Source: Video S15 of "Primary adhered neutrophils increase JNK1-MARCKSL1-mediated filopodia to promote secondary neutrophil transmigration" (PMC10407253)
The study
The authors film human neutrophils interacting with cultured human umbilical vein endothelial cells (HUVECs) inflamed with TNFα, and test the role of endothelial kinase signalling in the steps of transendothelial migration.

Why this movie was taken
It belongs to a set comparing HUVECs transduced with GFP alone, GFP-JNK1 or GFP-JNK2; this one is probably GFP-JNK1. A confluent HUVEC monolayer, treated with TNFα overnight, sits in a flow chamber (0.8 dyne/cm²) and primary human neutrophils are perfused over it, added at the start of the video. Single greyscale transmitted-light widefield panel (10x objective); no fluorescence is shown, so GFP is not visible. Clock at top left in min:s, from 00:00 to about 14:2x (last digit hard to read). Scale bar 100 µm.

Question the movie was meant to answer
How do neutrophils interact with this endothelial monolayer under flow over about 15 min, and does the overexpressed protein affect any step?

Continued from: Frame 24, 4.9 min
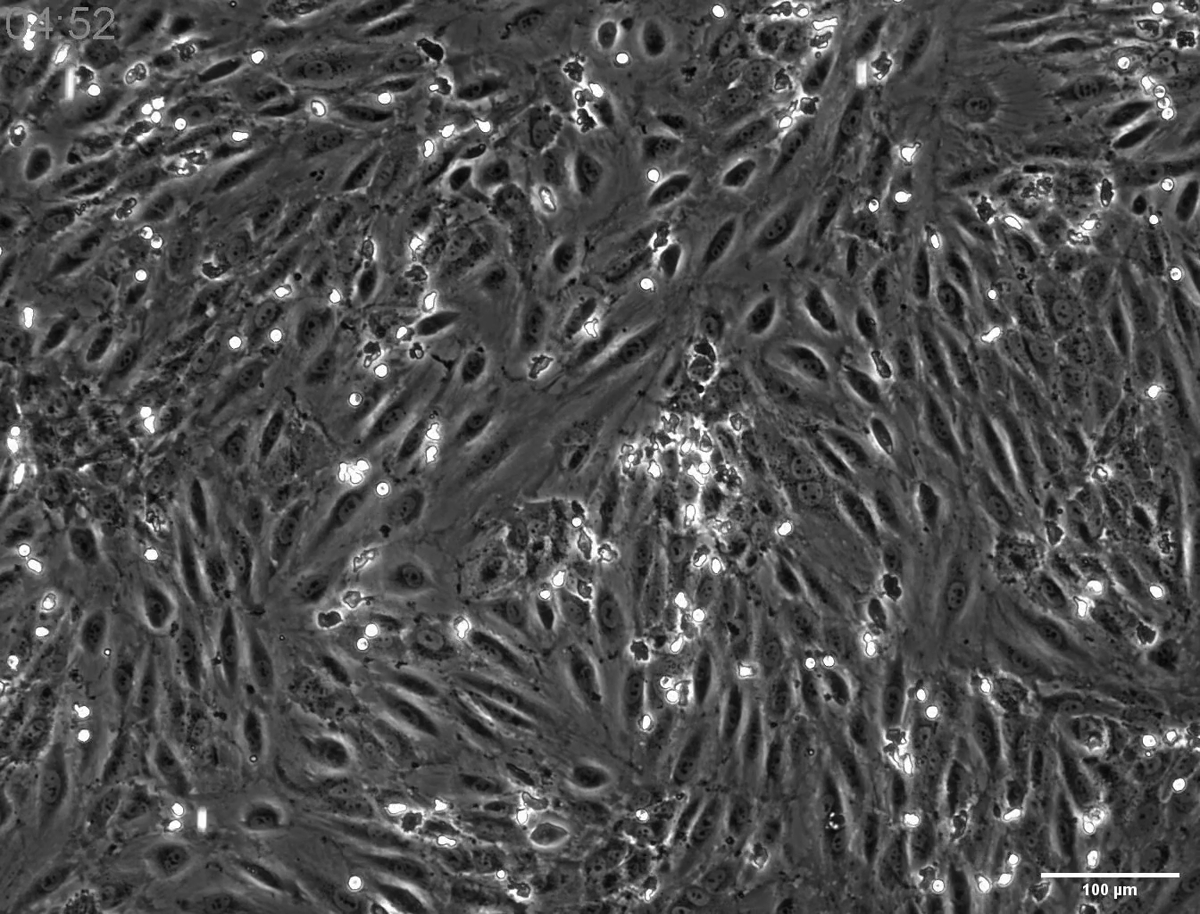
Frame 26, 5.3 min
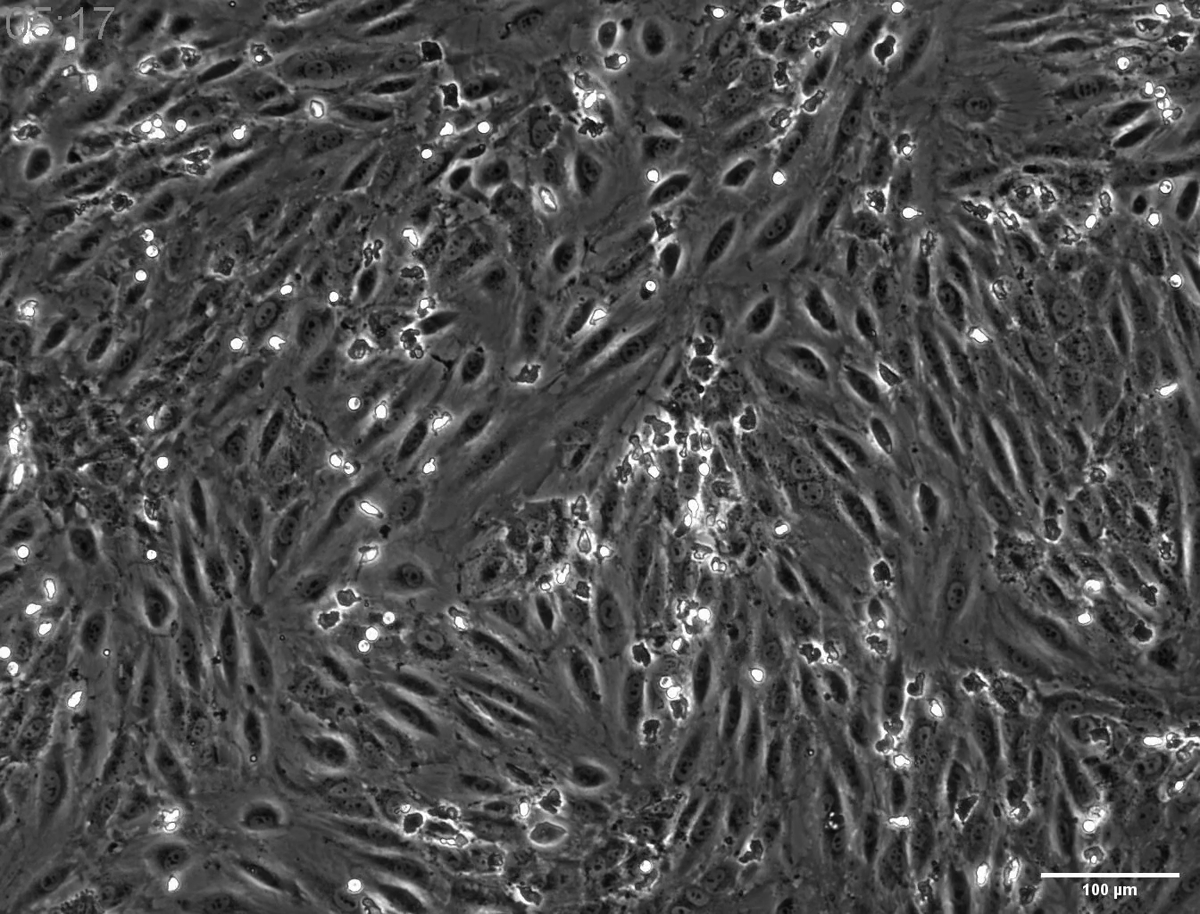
Entry now appears to be outpacing capture: refractile neutrophils thin out while ragged, phase-dark bodies become more common, and few cells are seen passing in flow. To the lower right of the ridge, two adjacent round neutrophils become flat and dark within 25 s, and near the upper edge another round cell loses most of its brightness. Both changes fit passage beneath the endothelium.

Other neutrophils are still crawling. Left of the ridge, two neighbours from one string separate in opposite directions along the flow axis, each by roughly 7 to 10 µm, so drag alone cannot explain the motion; polarised actin and integrin turnover probably drives it. A nearby cluster also breaks up, and one of a round pair farther left disappears, so attachment can still fail.

Dimming alone is not proof of crossing. The three-cell group's first candidate, which flattened and turned grey at 3.4 min, has crawled more than 20 µm from that spot, mostly against the flow, and now regains a large bright cap while trailing a thin tail. It probably never fully crossed, or pushed part of itself back on top. The endothelium shows no lasting gaps.

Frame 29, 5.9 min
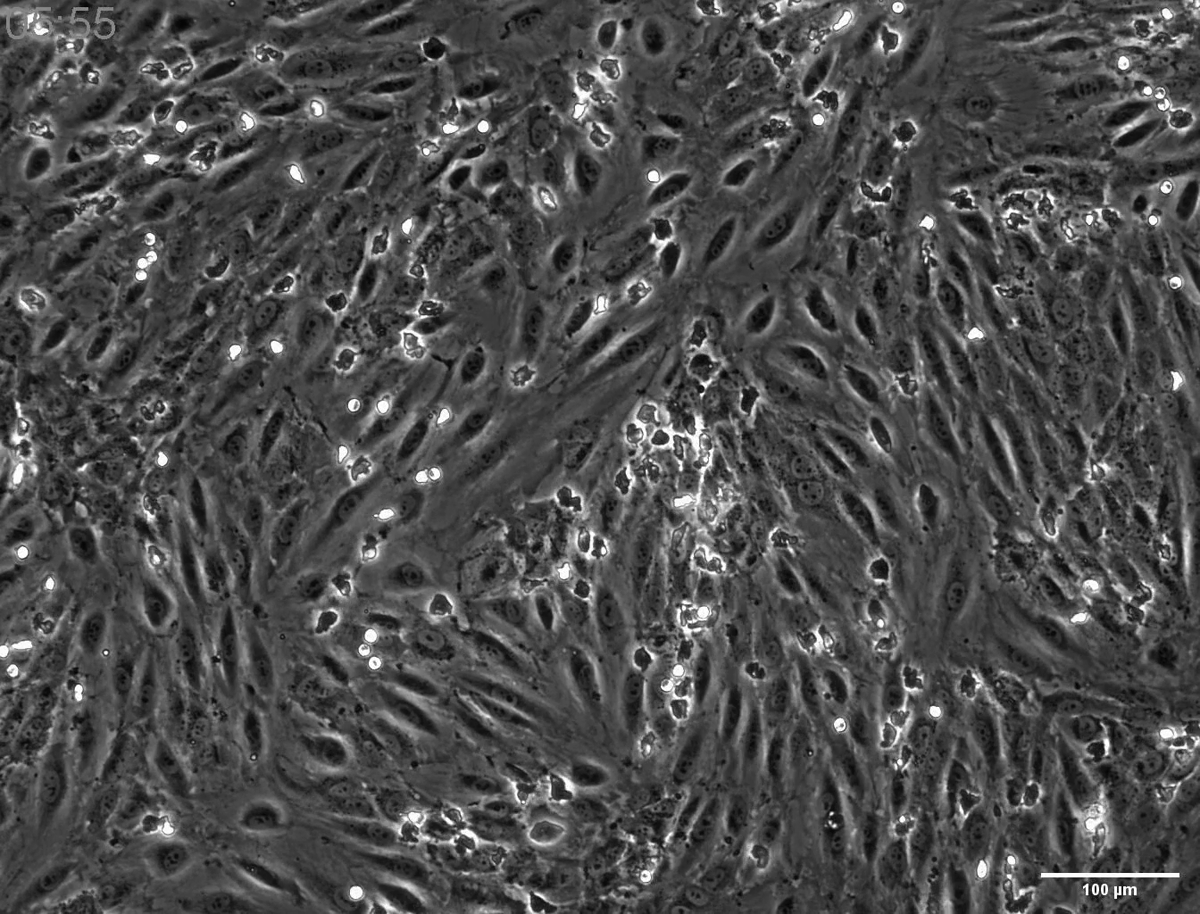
Neutrophil entry continues to dominate, and one cell now shows what looks like the whole sequence. Below and right of the ridge, a bright neutrophil elongates by 5.5 min, shrinks to a bead on a grey body by 5.7 min, and is a ragged, phase-dark shape by 5.9 min. This fits a cell body squeezing under the endothelium within about 40 s, the bead being the last part above. A second cell beside the ridge and two in the upper-left monolayer darken likewise.

Beside the granular island, another neutrophil crawls roughly 15 µm while spreading and losing brightness. It keeps a bright halo, so it may be only partly under.

Not all neutrophils progress: left of that cell, three stay round but shift downward and line up along the flow axis. Strings can therefore also form by rearrangement of adherent cells, which weakens the earlier inference of secondary capture.

Few new cells land, and the endothelium shows no lasting gaps.

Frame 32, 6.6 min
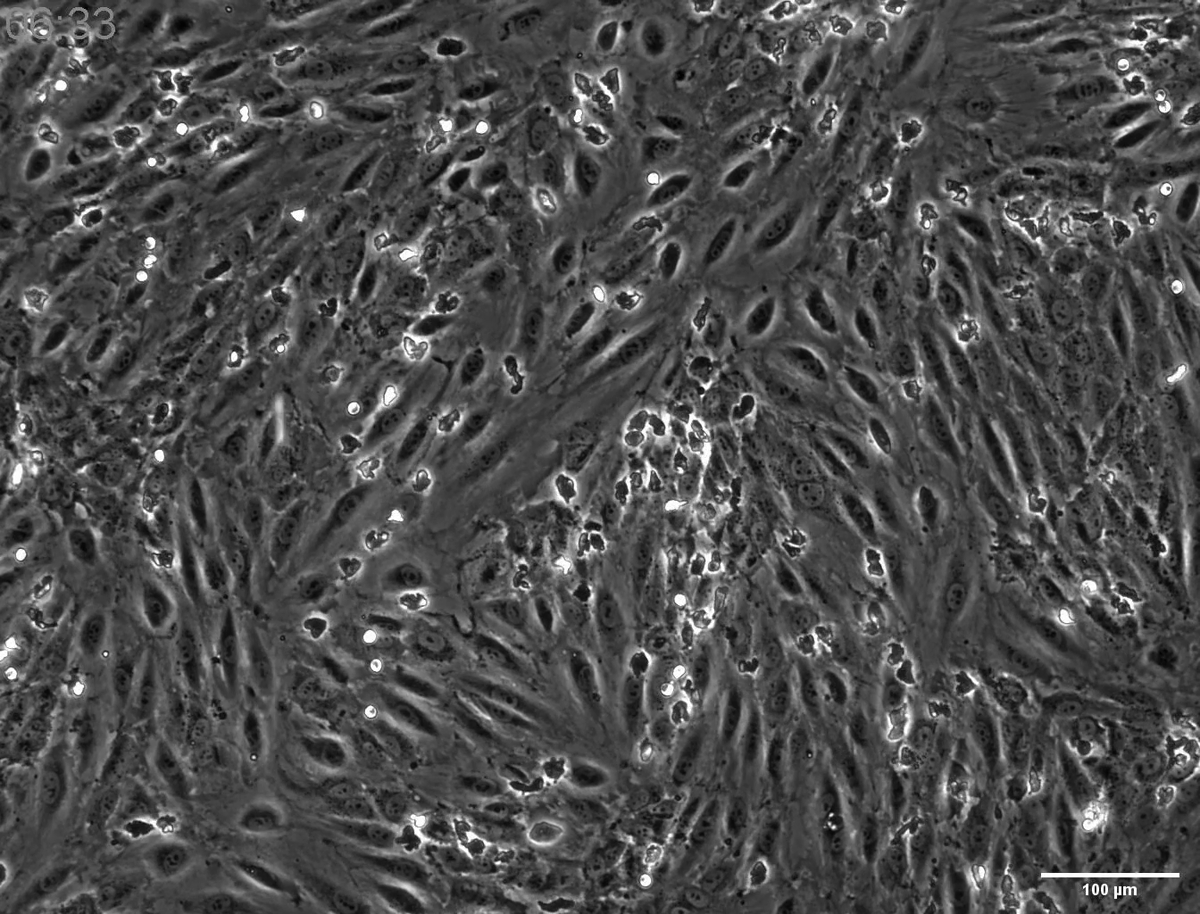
Entry is spreading through the arrested population, and cells already dark are moving. On the smooth endothelium left of the ridge, at least two bright neutrophils shrink to a bead on a darker body by 6.4 min and lose nearly all brightness by 6.6 min, supporting passage beneath the sheet in tens of seconds. A spiky, bright-rimmed neutrophil nearby waits through 6.1 min, then darkens and stretches into a two-lobed body, probably squeezing through or crawling below.

Beside an upper-middle nucleus, an already dark cell stretches into a curved band, shifts about 10 µm and pales. That fits thinning and migration under the endothelium.

Activation remains uneven: one round neutrophil is unchanged while its neighbour becomes lobed. In the string of three, the top and lowest cells hold while the middle one slips past the lowest and travels about 40 µm downstream in 25 s, still round. At an average near 1.6 µm/s, fastest in the first 13 s, this fits slow rolling, so strings also come apart, and cells within one string can differ in how firmly they are held.

Only occasional streaks mark new arrivals, and no lasting endothelial gaps appear.

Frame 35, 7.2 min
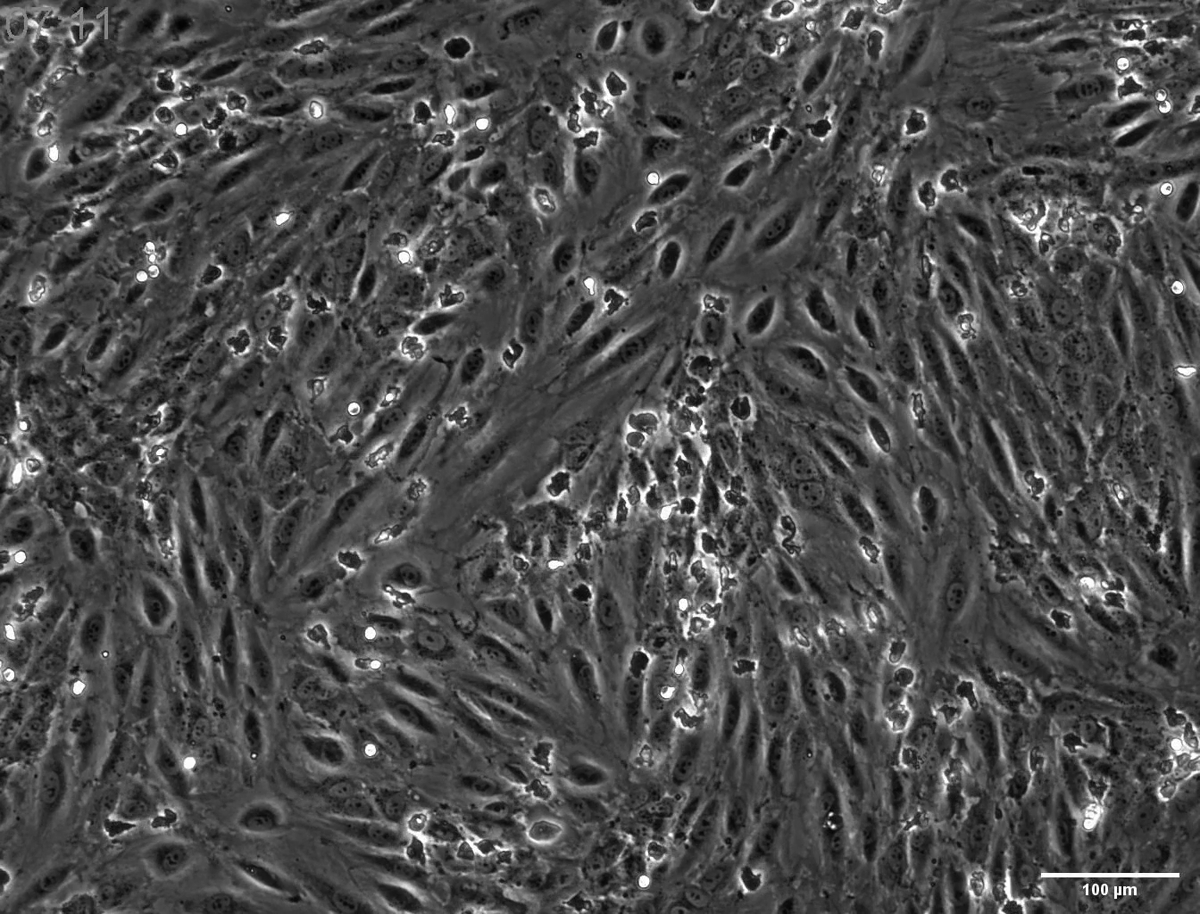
Entry continues to spread, and cells that lag behind are mostly limited by their own progress. In the upper-left monolayer, two nearby neutrophils with bright remnants become ragged and wholly dark within about 25 s, consistent with slipping under the endothelium. Below them, an elongated cell shrinks to a bead on a grey body over 38 s, while its round neighbour never changes. They share almost the same patch of endothelium, so the laggard is probably less activated or lacks a usable junction.

Another bright neutrophil stretches and moves roughly 10 µm across the flow axis. Drag cannot explain that direction, so it is probably crawling on integrins above the sheet.

The round cell that left its string pauses for 13 s, then moves nearly 30 µm downstream in 25 s. This stop-and-go fits rolling with brief bonds. The partner it passed puts out a dark lobe and is a bright bead on a grey body by 7.2 min, so it has begun to spread or enter. In the upper-left string, four cells that had overlapped draw apart by 6.8 min, without a new capture, and one of them then spreads into an irregular shape beside its round partners. The endothelium shows no lasting gaps.

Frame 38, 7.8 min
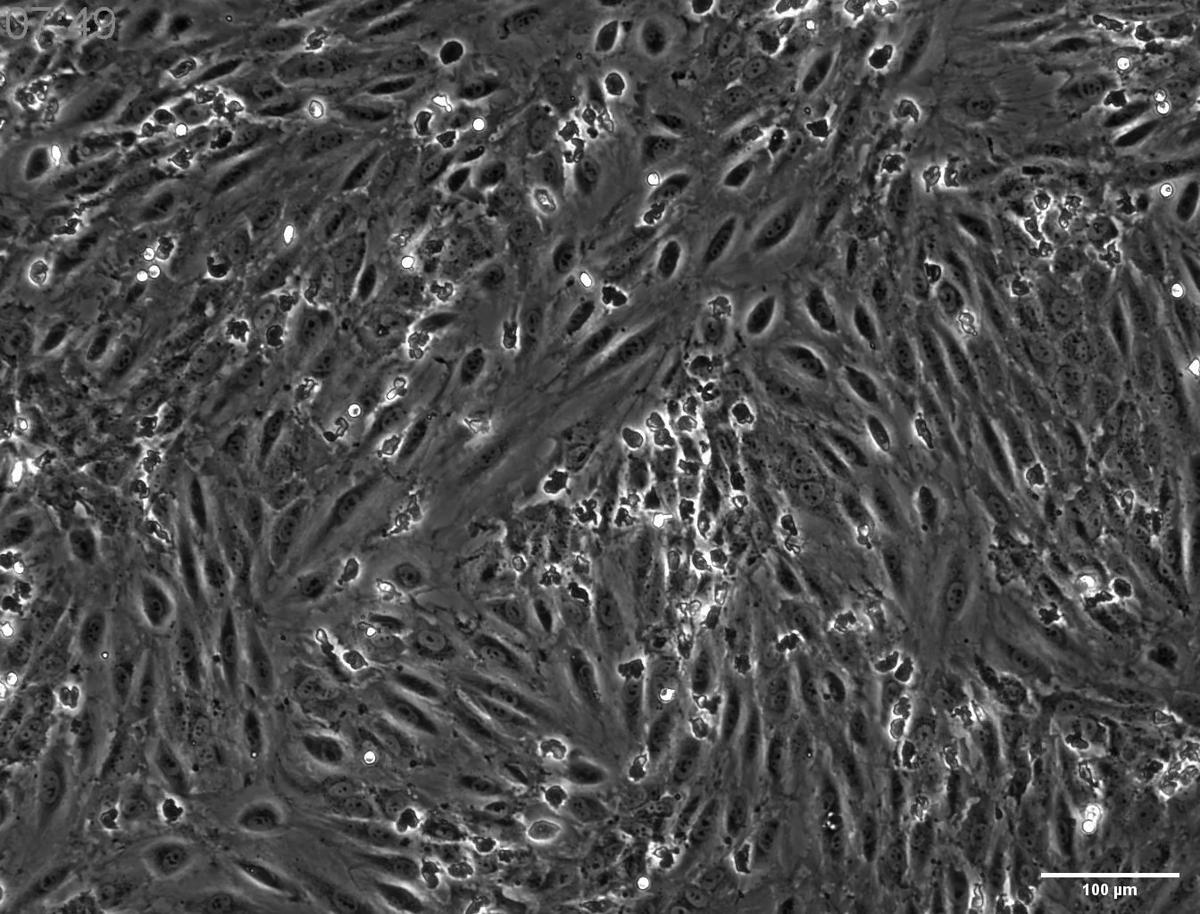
Entry now reaches cells that lagged behind, while flow removes a weakly held one. In the string left of the ridge, the lowest cell, the stop-and-go roller, drifts only about 5 µm in the first 25 s and then holds. That fits a switch from selectin bonds to integrin arrest. The long-unchanged top cell shrinks to a bead in the last 13 s. Their middle neighbour darkens and moves roughly 15 µm sideways, probably by crawling during or after entry. By contrast, a round neutrophil farther left vanishes by 7.4 min, probably detached.

Speeds vary: beside the ridge one bright wedge dims within 13 s, leaving a dark, spiky cell by 7.6 min, whereas a neighbour along the ridge keeps its bright cap throughout. A round cell near the left edge darkens over about 25 s.

Bright clusters on the ridge and granular island resolve into separate dark bodies, consistent with neutrophils dispersing below. I see no clear new arrivals or lasting endothelial gaps.

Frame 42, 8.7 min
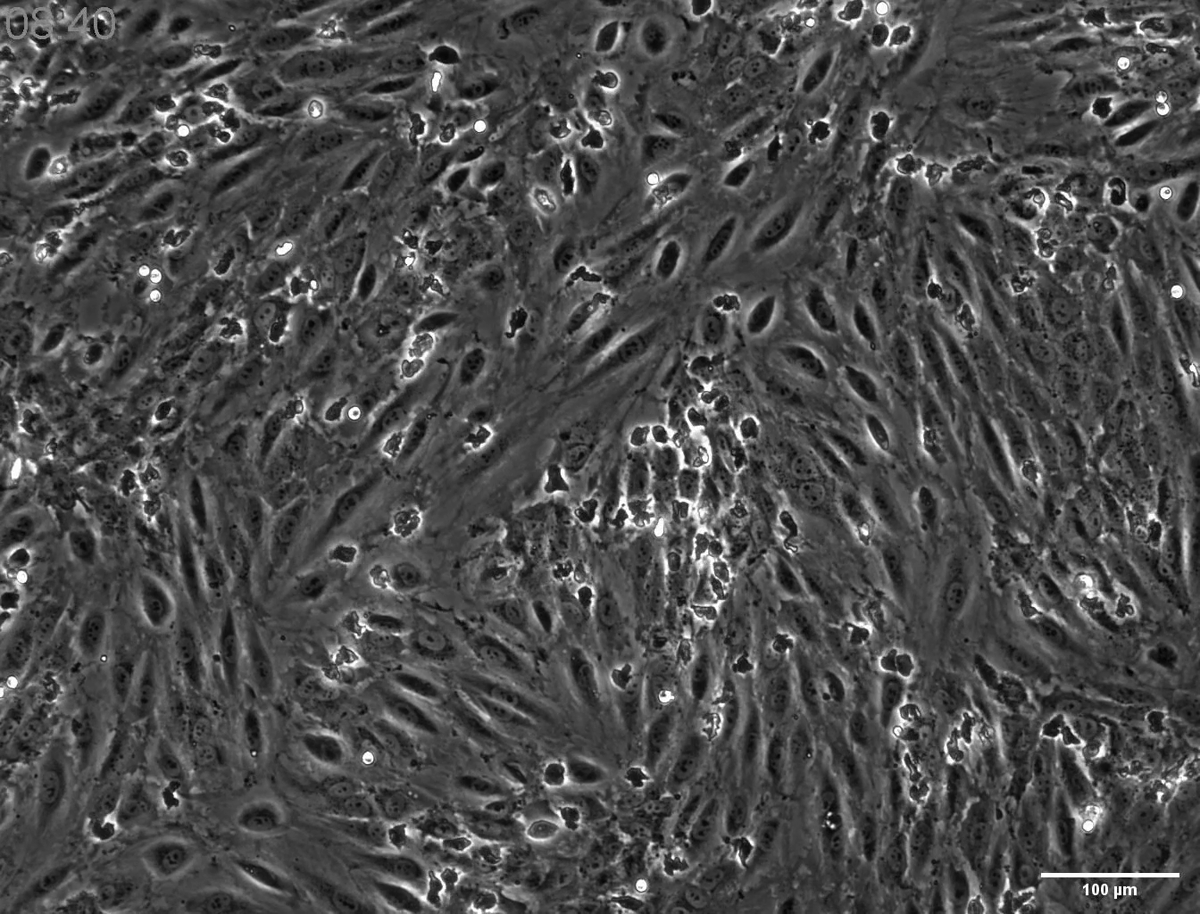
Most neutrophils that commit now appear to be below the endothelium or on their way, leaving a small round, refractile population that looks poorly activated. In the upper-left monolayer, a bright cell beside an endothelial nucleus dwindles to a bead on a grey body over about 50 s, slower than the fastest entries. Another round cell nearby shrinks to an irregular remnant, and one in the upper-middle area darkens.

Shape change does not guarantee entry: a bright spindle repeatedly reshapes and reorients yet stays refractile, probably polarising on top without finding a route. A grey, lobed neighbour crawls about 18 µm, mostly against the flow, until it meets another neutrophil.

The upper-left trio holds its triangle until 8.5 min, then realigns along the flow by 8.7 min. One cell probably rolled about 25 µm past its partners, so their bonds remain weak.

The endothelium also changes. Below the trio, a smooth, featureless patch spreads abruptly between 7.8 and 8.3 min as the margins around it draw back, then holds at roughly 240 µm². It could be a gap opened by endothelial retraction or a stretched, thin lamella, so barrier integrity there is uncertain.

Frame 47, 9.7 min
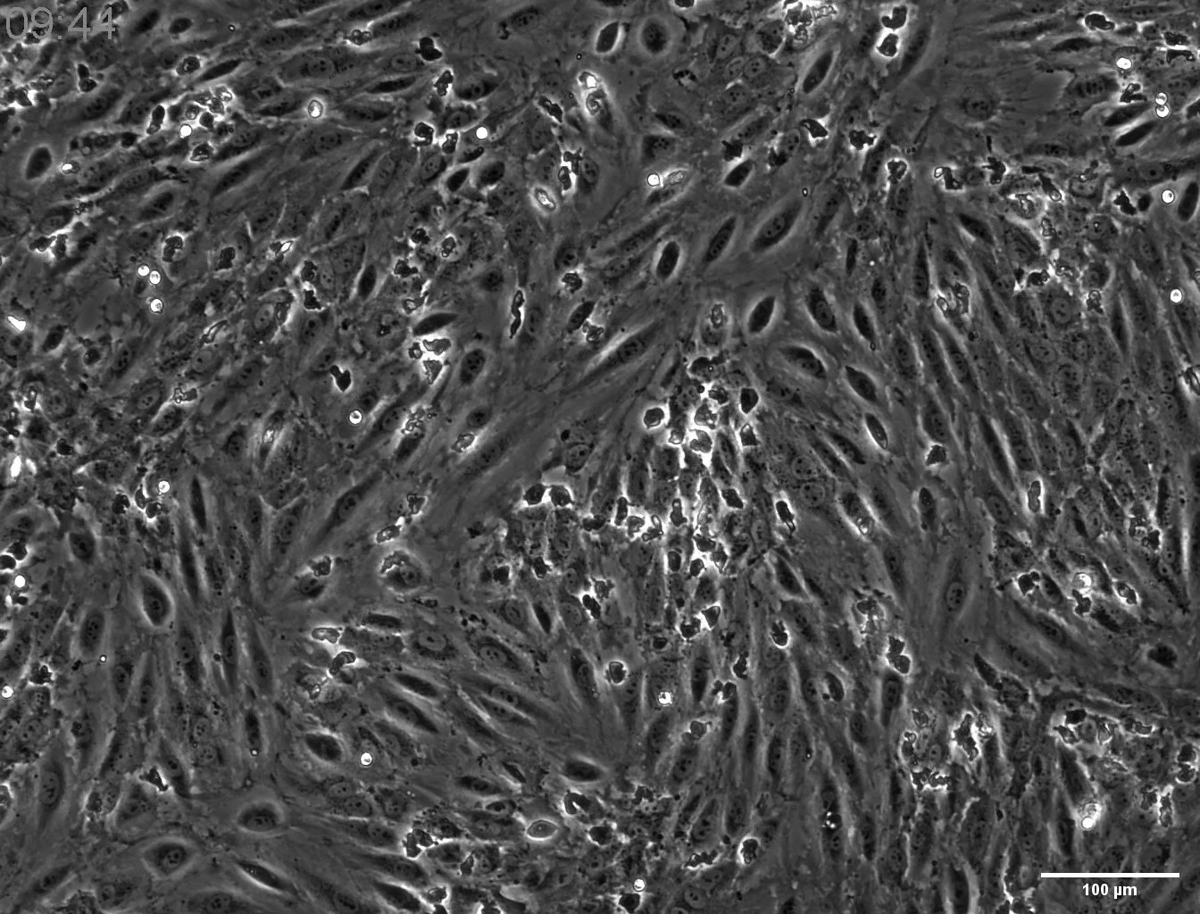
The process has shifted from entry to movement of neutrophils already dark, probably under the sheet. At the left edge of the ridge, a phase-dark neutrophil glides about 17 µm down and away from it, slowing as it goes, while a second closes up beside it. The first leaves a small smooth patch that could be pulled-aside lamella or a small gap. Higher up, a compact dark cell stretches into a long band, as expected of squeezing through a tight space.

Beside a round cell that hardly moves, a ragged neighbour gathers into a compact dark body and travels roughly 25 µm against the flow. Drag cannot explain that; actin-driven crawling can, above or below the sheet.

A bright upper-left spindle, probably the one that kept reorienting, fades to a grey remnant, so it may have found a route after all. Most round cells barely shift, and the trio's lowest slips only 8 µm, so their arrest without spreading persists. The smooth patch below the trio does not visibly grow.

